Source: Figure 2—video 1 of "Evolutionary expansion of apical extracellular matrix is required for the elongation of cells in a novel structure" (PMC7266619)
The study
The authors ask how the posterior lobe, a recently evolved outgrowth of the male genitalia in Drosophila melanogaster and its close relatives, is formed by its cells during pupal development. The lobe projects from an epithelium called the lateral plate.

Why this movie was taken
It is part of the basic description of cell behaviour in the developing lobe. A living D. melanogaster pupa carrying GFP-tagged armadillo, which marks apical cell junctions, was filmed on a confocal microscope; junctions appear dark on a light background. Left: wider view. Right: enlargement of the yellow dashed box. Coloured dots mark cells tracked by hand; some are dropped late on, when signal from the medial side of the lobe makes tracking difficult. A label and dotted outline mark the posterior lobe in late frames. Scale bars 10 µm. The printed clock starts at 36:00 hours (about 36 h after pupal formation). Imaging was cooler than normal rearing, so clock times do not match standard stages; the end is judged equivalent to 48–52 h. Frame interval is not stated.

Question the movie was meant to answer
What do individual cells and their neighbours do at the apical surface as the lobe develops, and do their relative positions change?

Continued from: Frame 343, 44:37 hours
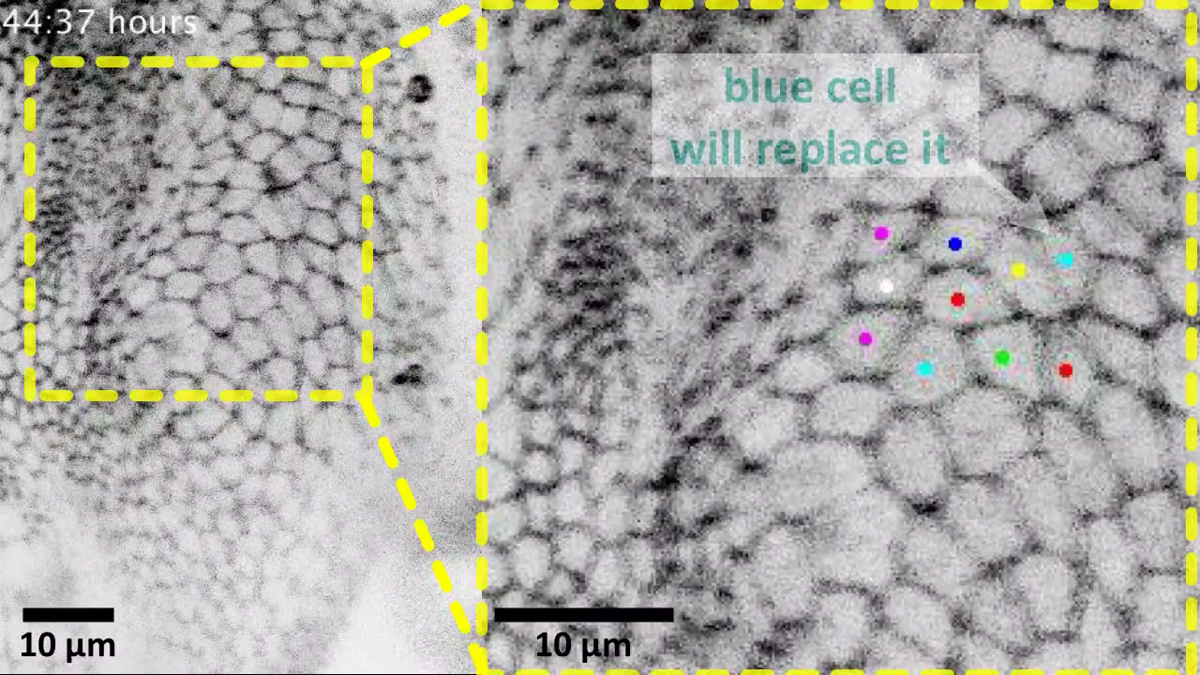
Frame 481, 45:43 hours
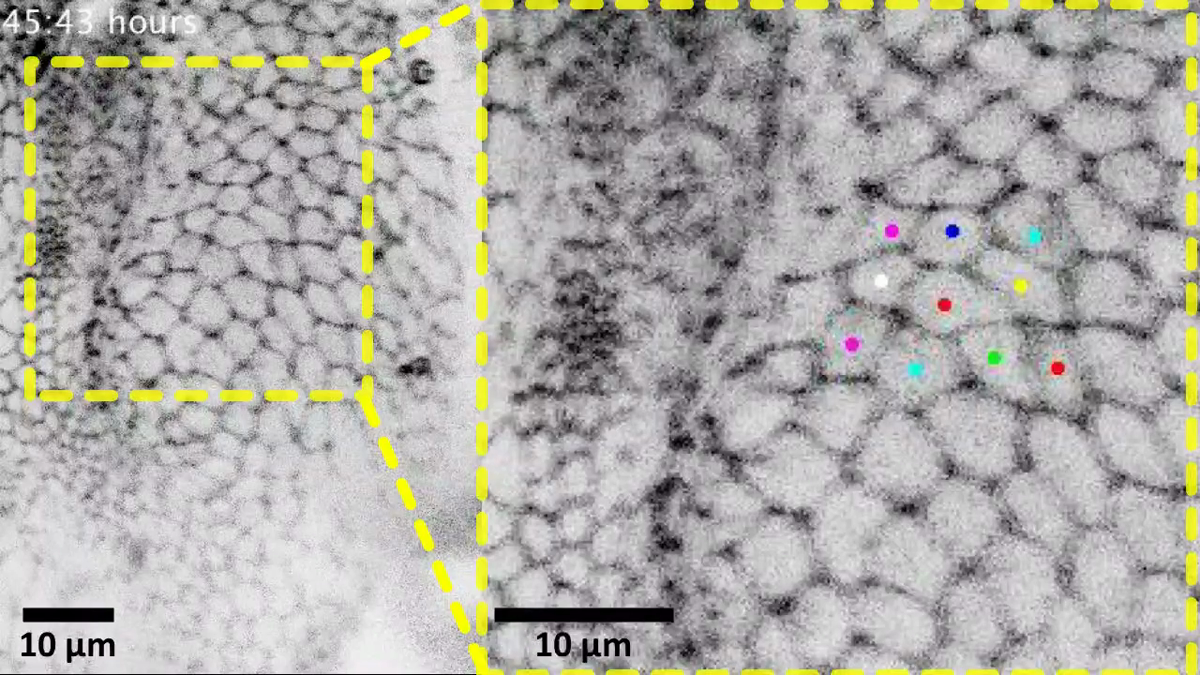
The lateral plate has closed the place left by the lost upper green cell, with a neighbour moving in and keeping the sheet continuous. Outer cyan moves about 2 µm while the rest of the patch shifts only about 0.3 µm on average. It swings around yellow at an almost constant distance, its spacing from blue falls from about 6 to 4.6 µm, and it now appears to border blue directly. No open apex has returned at the site, which favours true loss from the surface over an outline hidden by tilt. Neighbours were probably drawn in along their shared junctions, but how the cell left remains unresolved.

The repair changes several contacts at once. As outer cyan leaves yellow's flank it no longer reaches outer red, and an untracked cell from its far side comes to border yellow. These exchanges follow cell loss and are not evidence of active intercalation on their own. The other tracked cells keep their order: upper magenta and blue move about a fifth closer, while white and lower magenta separate by about a quarter.

Beside the patch, blurred Armadillo signal now ends at a straighter, sharper line, probably a steepening edge or crease, though no lobe is clearly outlined.

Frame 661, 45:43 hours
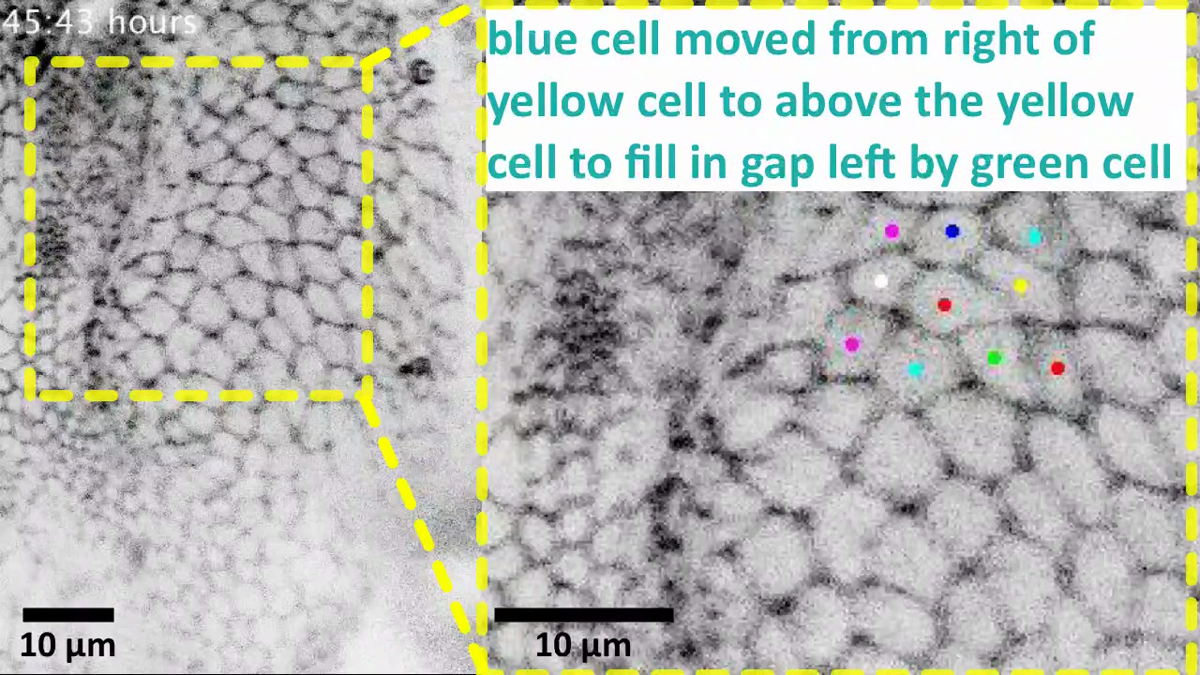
The epithelium shows no new behaviour here: the clock stays at 45:43 and every junction and tracked cell holds its place while an annotation is displayed, so this stillness says nothing about whether the tissue is stable.

The annotation supports the earlier reading that a neighbour took the place of the lost upper green cell. Its "blue cell" must be the one I call outer cyan, since that cell swung around yellow into the vacancy, whereas the dark-blue-dotted cell has stayed on the other side of the gap. Outer cyan now sits beside both yellow and dark blue, with no open apex left between them.

The clear neighbour changes among the tracked cells therefore follow the loss of a cell from the surface, the fourth such loss seen near the patch. They show that these cells can shift position locally to keep the sheet sealed, but such repairs are not evidence that widespread intercalation builds the lobe. The frames do not show whether the neighbours pulled themselves in or were drawn in passively.

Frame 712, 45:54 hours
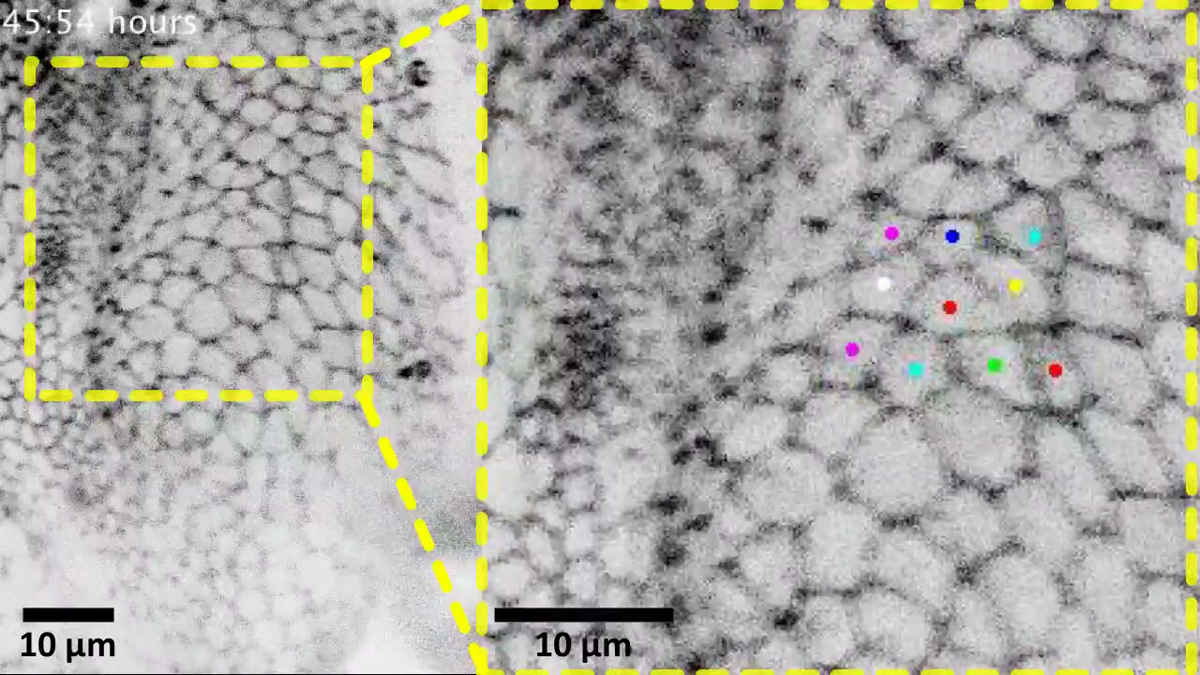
The patch keeps its repaired arrangement through the one 11-minute step in this interval. Outer cyan stays about 4.6 µm from blue and at the same distance from yellow, and no open apex reappears between them, so the contact formed after the upper green cell's loss persists, at least for now. The other tracked cells move no more than about 0.4 µm and keep their order. Inner red and yellow draw about a tenth closer, within the range of earlier reversible fluctuations.

The side facing the crowded tissue changes more. The heavy Armadillo outlines around the white-dotted cell and around the narrow apex beside lower magenta become fainter, while the dense cluster in the crowded zone shifts by about 1–2 µm with little matching movement of the patch. This probably reflects a change in the angle or depth of that surface, rather than junction loss, since a small focal shift would look the same. No division or clearly outlined lobe is evident.

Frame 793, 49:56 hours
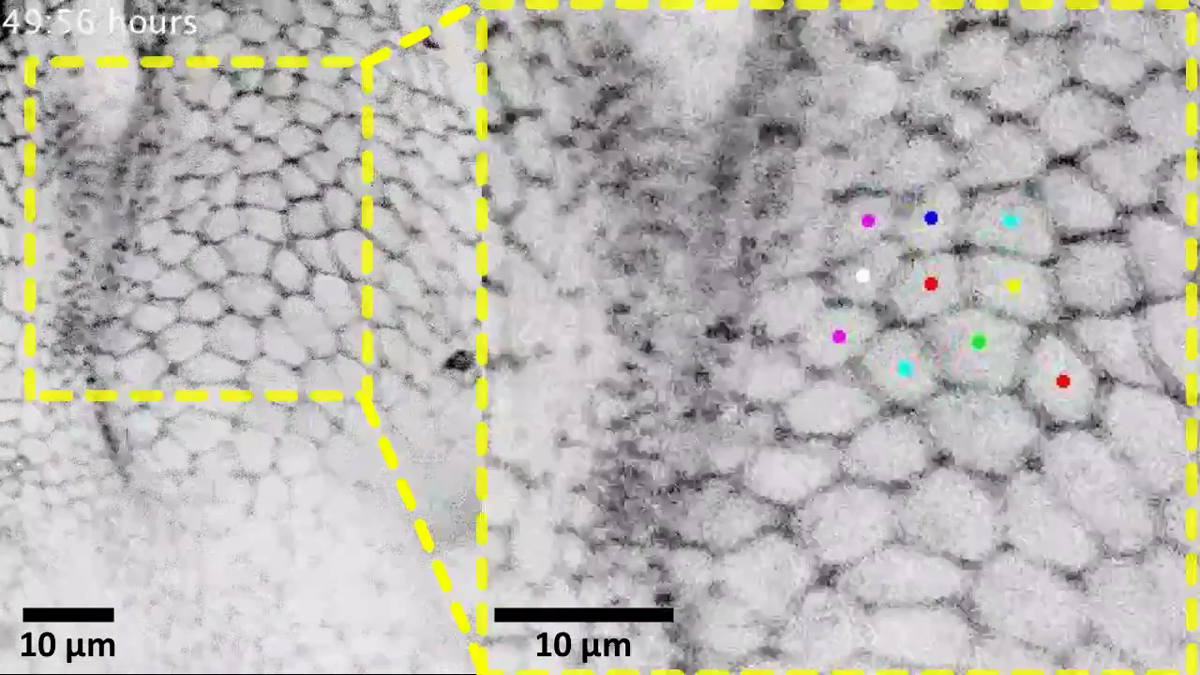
The lateral plate is now probably being carved into relief, while its tracked cells mostly keep their neighbours. The Armadillo-rich line beside the patch becomes continuous by about 46:27 and reaches farther along the tissue by 47:55. From about 48:30 a signal-poor gap opens at one end of it and then extends along the tissue between broad Armadillo bands. This suggests a cleft with steep walls whose junctions are viewed edge-on, though the gap could be a surface outside the focal plane. The clasper lies next to the lobe, and its cleavage from the lateral plate normally begins earlier (PMC10937369), so this may be an existing furrow deepening. The lobe is not yet distinctly outlined.

One more cell leaves the surface: an untracked apex bordering blue, about 4 µm wide at 45:54, shrinks by 46:27 to a dense Armadillo patch at 46:38–47:00 and is replaced by neighbours meeting at a junction. Outer cyan stays about 4–4.5 µm from blue, so the repaired contact lasts four hours. Outer red resumes its outward drift: its spacing from lower green grows from about 3.5 to 5.2 µm, mostly after 47:11, as its own apex broadens, so apical expansion could explain much of this. I see no completed exchange elsewhere, no division and no further loss of a tracked cell.

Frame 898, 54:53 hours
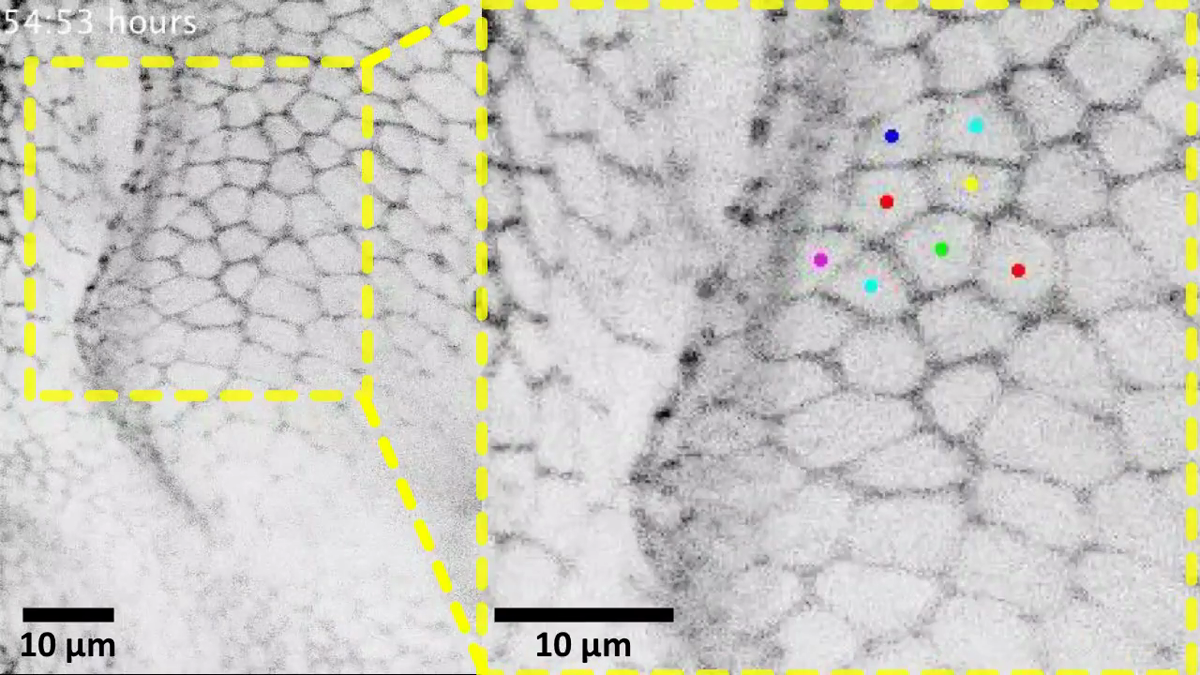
The posterior lobe now appears to be standing out from the lateral plate. By 51:35 the lobe-side Armadillo band dominates while the opposite band fades; from 53:14 to 54:53 the remaining band narrows into a sharp, outward-bowed contour. This is probably a steep medial face seen nearly edge-on, supporting the cleft reading, although focus may contribute. Distinct, larger apices appear across the cleft.

The eight cells still tracked move about 5.5 µm as a group, roughly along the cleft and about half of it by 51:35, and keep their order. Outer red's spacing from lower green fluctuates between about 4.4 and 5.4 µm and stays above its value before 47 h, in step with an outer red apex that has grown to about 20 µm², so broadening rather than exchange probably holds their centres apart. Lower magenta and lower cyan close by about a quarter late in the interval, perhaps partly through foreshortening. White and upper magenta lose their dots beside the blurred medial face, which reflects tracking difficulty and is not evidence of delamination.

Relief thus grows without visible intercalation or division among the tracked cells. Cell elongation in height or tissue bending could produce it, but apical junctions cannot distinguish them.

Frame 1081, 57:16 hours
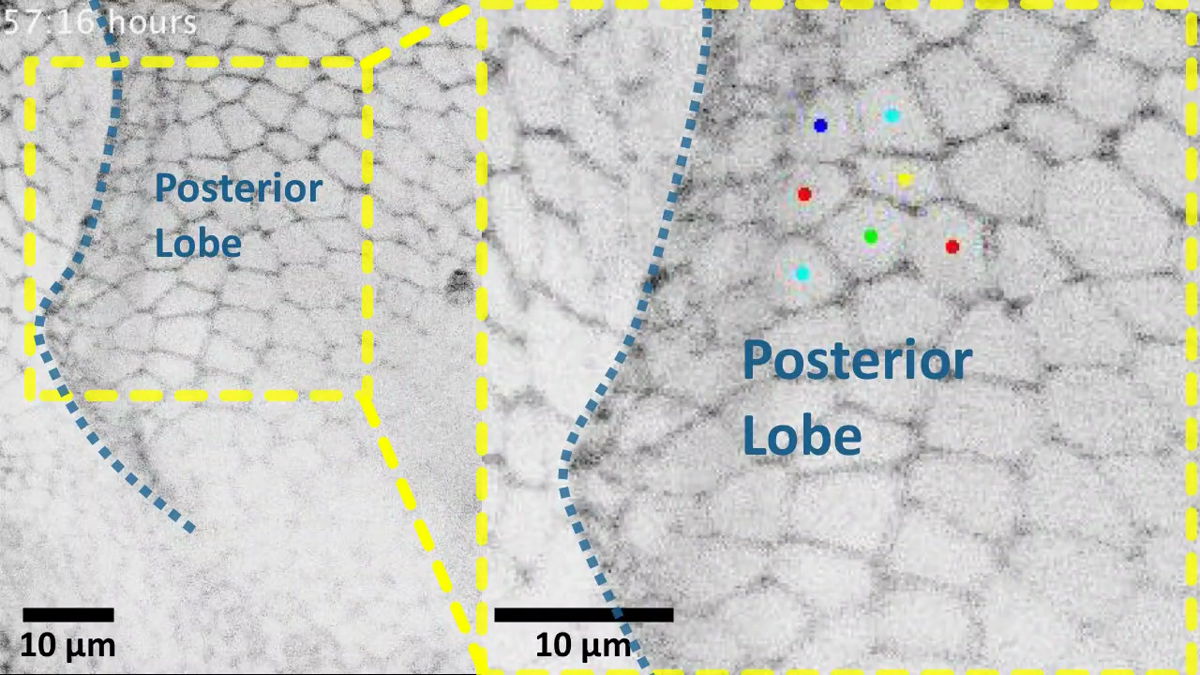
The posterior lobe has become a distinct projection from the lateral plate, and the added outline confirms that the bowed contour I read as a steep face is its edge. From 54:53 to 57:16 that edge and the seven cells still tracked move together by about 4 µm toward the cleft, fairly steadily. Outward growth probably contributes, but whole-organ motion or drift cannot be excluded.

Neighbour order holds and most spacings change by less than a fifth. The repaired contact between outer cyan and blue persists, their spacing slightly shorter at about 4 µm. At the lobe margin, dense Armadillo signal loosens and rounded outlines become discernible, probably as the curved face changes angle. Lower magenta loses its dot there, a tracking limit rather than evidence of delamination. The stillness after 57:16 is an annotation pause.

Overall, relief arises with one resolved neighbour replacement among the tracked cells, after one of them was lost, a few losses of untracked cells nearby, and no resolved division or active intercalation. This favours change in cell shape, probably in height, as other work reports for this lobe (PMC7255797), though an apical view of a few cells cannot prove it.

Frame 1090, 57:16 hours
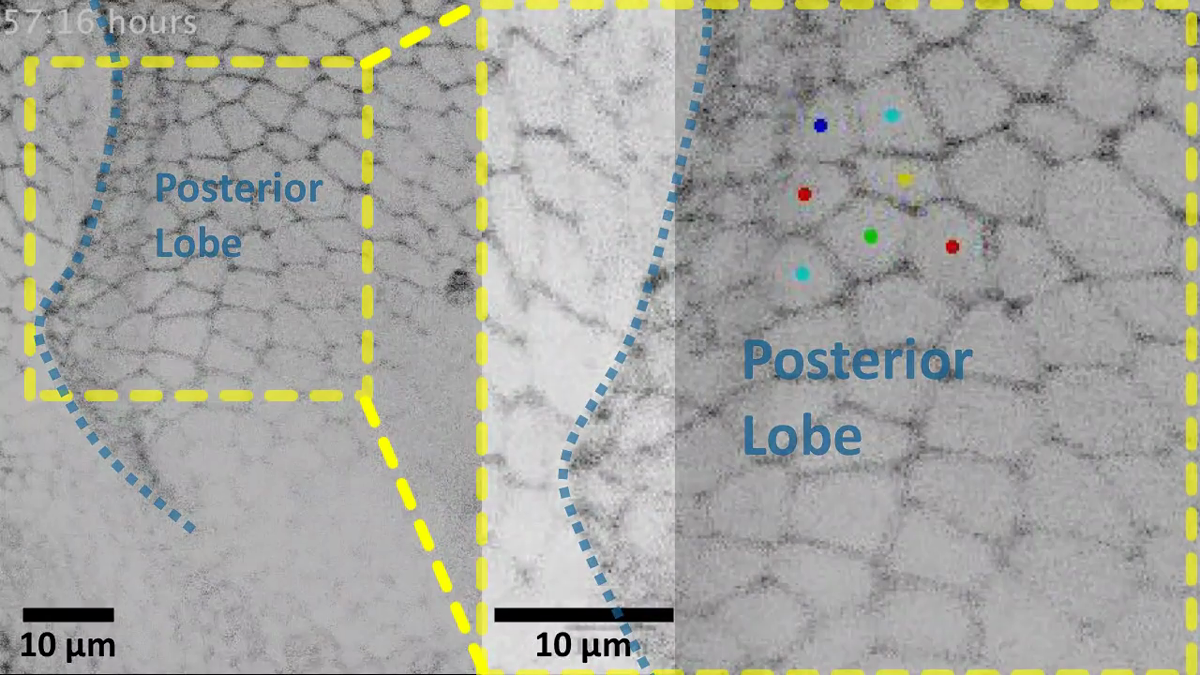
The lobe epithelium does nothing new here: the clock stays at 57:16, and every junction, tracked cell and stretch of the lobe margin keeps its place. The uneven darkening is the movie fading out over a held image, so it does not report a change in Armadillo level or junction strength, and the stillness does not show that the lobe has stopped growing.

The final arrangement leaves the earlier conclusion as it was. The seven cells still marked lie together in a continuous junctional sheet on the lobe, with outer cyan beside blue and yellow, the contact made after the upper green cell was lost. Growth with so little neighbour change probably relies on cells changing shape, most likely in height, but testing that would need a lateral membrane or cytoplasmic label seen in depth.

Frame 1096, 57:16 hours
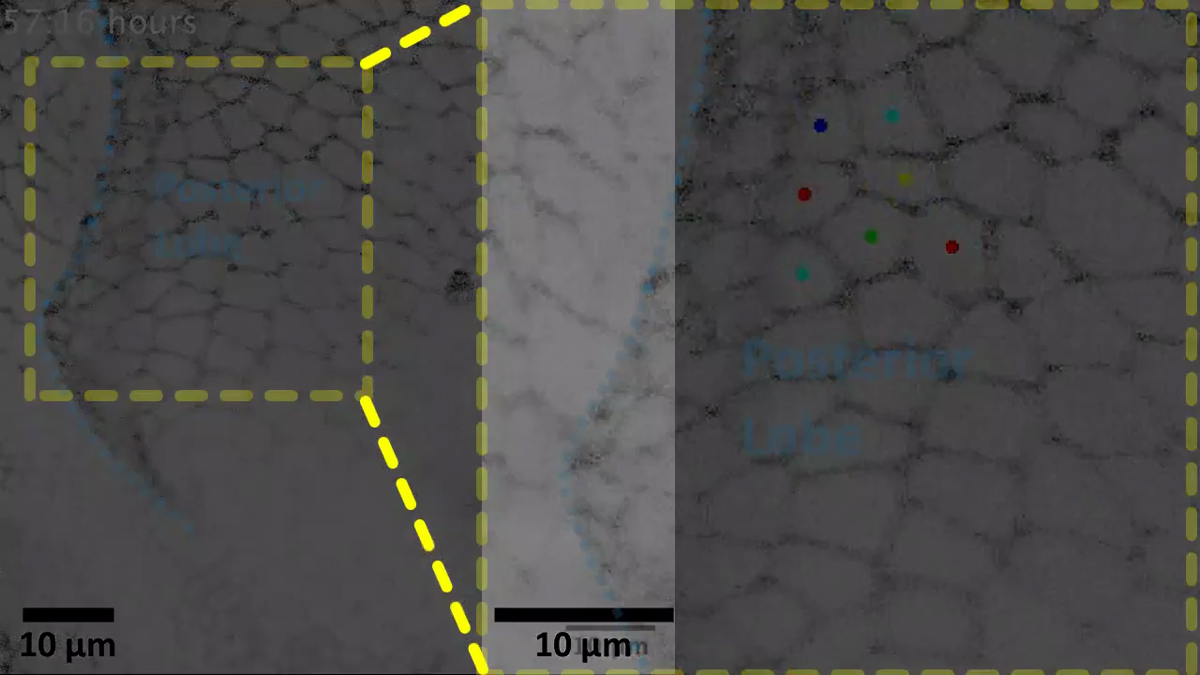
The lobe epithelium shows no further change: the clock stays at 57:16, and the seven tracked cells, their junctions and the lobe margin hold their places while the final image fades out. The dimming therefore says nothing about Armadillo levels or adhesion, and the held image cannot show whether growth continues.

One limit on the earlier conclusion deserves emphasis. The cells followed to the end lie on the lobe face that stayed traceable, whereas those nearest the medial margin lost their dots as junctions blurred there. Stable neighbours are thus shown only for this small group, and exchange or cell loss on the medial side could have gone unseen. A change in cell height remains a probable explanation for the relief, but it is inferred from the scarcity of rearrangement and was not observed directly.

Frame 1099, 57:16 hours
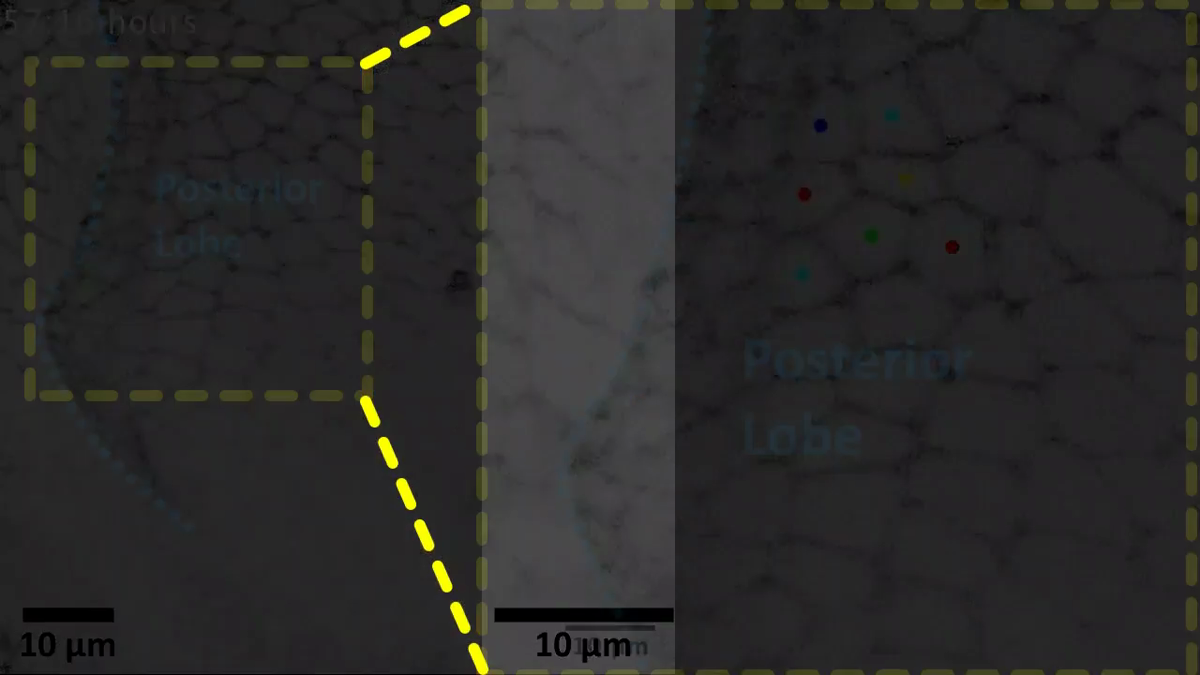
The lobe epithelium shows no new behaviour: the clock stays at 57:16, and the seven tracked cells, their junctions and the lobe margin keep their places as the held image fades further. Junctions that look weaker here are only dimmed with the picture, so they do not report a loss of Armadillo or of adhesion, and nothing can be said about whether the lobe is still growing.

The movie therefore ends with the conclusion little changed. Among the cells that could be followed, the sheet rose into a lobe with one resolved rearrangement, which came after a tracked cell left the surface; four untracked neighbours nearby closed their apices and left as well. Widespread intercalation is not supported in this small group, and a change in cell height remains the probable but unobserved alternative.

